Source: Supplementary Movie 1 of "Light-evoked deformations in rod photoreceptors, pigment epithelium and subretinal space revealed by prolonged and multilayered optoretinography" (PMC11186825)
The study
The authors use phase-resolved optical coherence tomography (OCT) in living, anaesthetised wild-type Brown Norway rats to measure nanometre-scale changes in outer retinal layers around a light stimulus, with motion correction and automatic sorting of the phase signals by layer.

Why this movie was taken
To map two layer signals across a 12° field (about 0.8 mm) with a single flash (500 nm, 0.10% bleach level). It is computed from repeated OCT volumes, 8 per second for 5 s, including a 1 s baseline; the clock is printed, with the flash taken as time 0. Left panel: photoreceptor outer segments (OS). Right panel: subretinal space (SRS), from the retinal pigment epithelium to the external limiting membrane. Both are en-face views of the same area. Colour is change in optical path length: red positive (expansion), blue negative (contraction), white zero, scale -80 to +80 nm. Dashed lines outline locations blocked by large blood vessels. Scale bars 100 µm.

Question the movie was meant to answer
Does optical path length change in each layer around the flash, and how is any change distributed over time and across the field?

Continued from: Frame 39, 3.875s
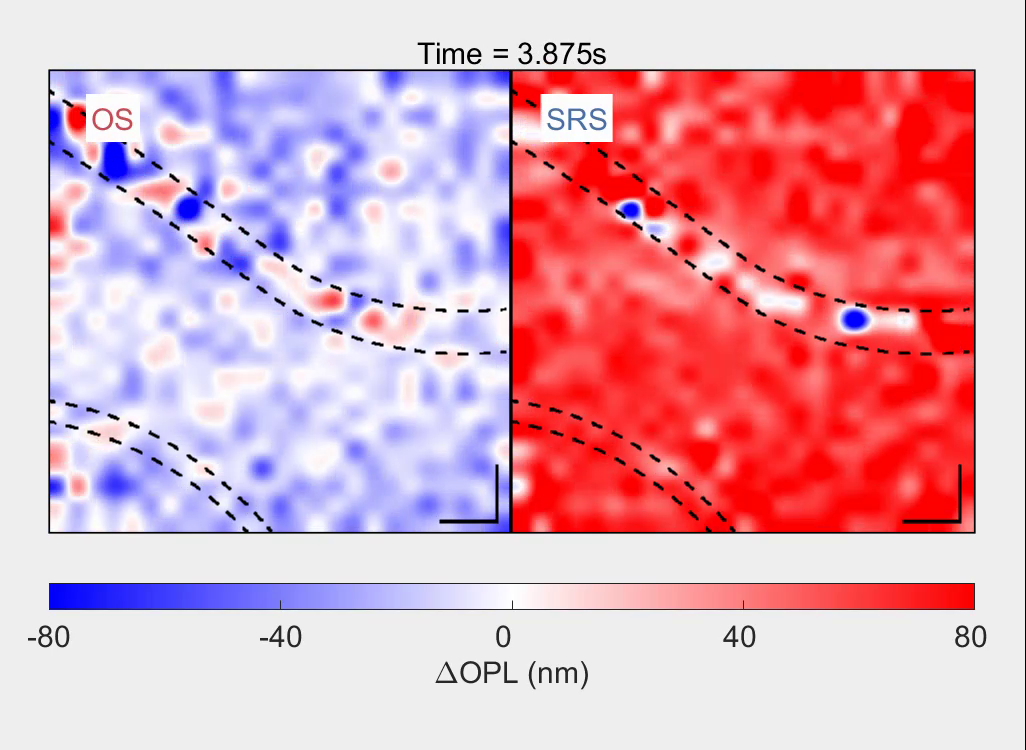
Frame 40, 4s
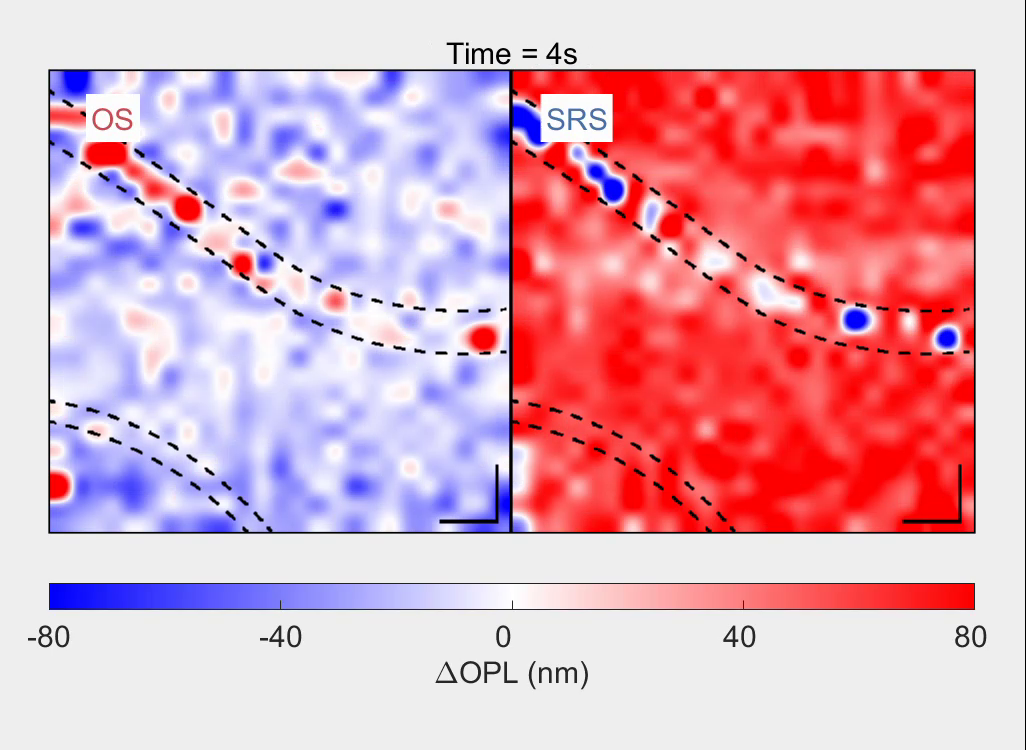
The outer retina ends the record still in its late light-driven state. The subretinal space remains expanded at about 61 nm on average. It is a few nanometres lower above the larger vessel and close beside it, but unchanged farther below, so a field-wide recovery is not shown. The rod outer segments remain about 15 nm below their dark length, with scattered positive patches that have moved since the last volume.

By 4 s, then, the two layers have separated: the outer segments' early, brief swelling has given way to a shortening of similar size, while the slower subretinal expansion persists across the lit field. Fluid held around the rods by altered ion transport remains the likeliest explanation, but the movie shows neither its source nor how it is cleared. The outer segments' fall below baseline is clear as a change in optical path; whether they are physically shorter is unproven.

At the vessel's far end, the outer segments jump strongly positive exactly where the subretinal space jumps strongly negative, probably a phase error affecting both measurements rather than tissue movement.

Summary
Rod outer segments convert light into a fall in cGMP and closure of cation channels, while the pigment epithelium and Müller glia regulate ions and water around them. Before the flash, neither layer showed a sustained change beyond a drift of a few nanometres. The outer segments lengthened optically by about 10 nm within 125 ms, reached 17 nm by 0.25 s, and held near 20 nm to about 0.75 s. They then shortened steadily, by about 14 nm per second from 1 to 3.5 s, crossing their dark length at 2.5 s and settling about 15 nm below it. The subretinal space gained only about 5 nm by 0.375 s, then climbed to 15 nm at 0.75 s, 33 nm at 1.625 s and 46 nm at 2.25 s, and slowed to reach 61–63 nm from 3.5 to 4 s. Water entering the outer segments during phototransduction, followed by fluid accumulating around the rods as ion transport changes, would probably explain the early swelling and the subretinal expansion. The movie measures only optical path, so neither water movement nor its route is shown.

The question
Yes: both layers change after the flash, with different time courses, and this movie answers clearly for this field and flash. The baseline frames (-0.875 to 0 s) show only small scattered values. Frames at 0.125–0.75 s show the fast, brief outer segment expansion; those from 0.5 s onward show the slower, roughly threefold larger subretinal expansion, and those after 2.5 s show the outer segments falling below baseline. All three changes cover nearly the whole field on both sides of the larger vessel, within which values are unreliable; subretinal expansion reads lower in the bands beside it. The answer is partial on three points: no flash-free run is shown, so slow phase drift cannot be excluded as part of the late outer segment fall; a millisecond response would be missed; and subretinal recovery lies beyond the record.

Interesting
First, the subretinal space, which includes the outer segments, initially gained less than they did: by 0.375 s the rest of the span had lost about 11 nm, a deficit that closed by 1 s. Space at their tips may be compressed, or another sublayer may shrink. The difference is clear in the field average, its cause a guess. Measuring tip-to-epithelium and inner segment paths separately, at faster rates, would test this.

Second, the outer segments did not return to their dark length and stop, but passed through it at an almost constant rate, when rods may still be saturated. That suits a slower opposing process, such as water loss, compression or an index change, better than simple recovery. The negative optical path is clear, physical shortening less so. Simultaneous electroretinography, longer no-flash controls and transducin-deficient animals would help.

Third, the outer segment fall and the subretinal expansion ran together and levelled off together at about 3.5 s. The two may share a cause, but water merely moving out of the rods cannot enlarge the whole span. After 2 s their small steps between volumes also tended to mirror each other, so part of the link may be measurement. Blocking pigment epithelial transport or Müller aquaporin-4 should show whether the subretinal rise changes without the outer segment decline.

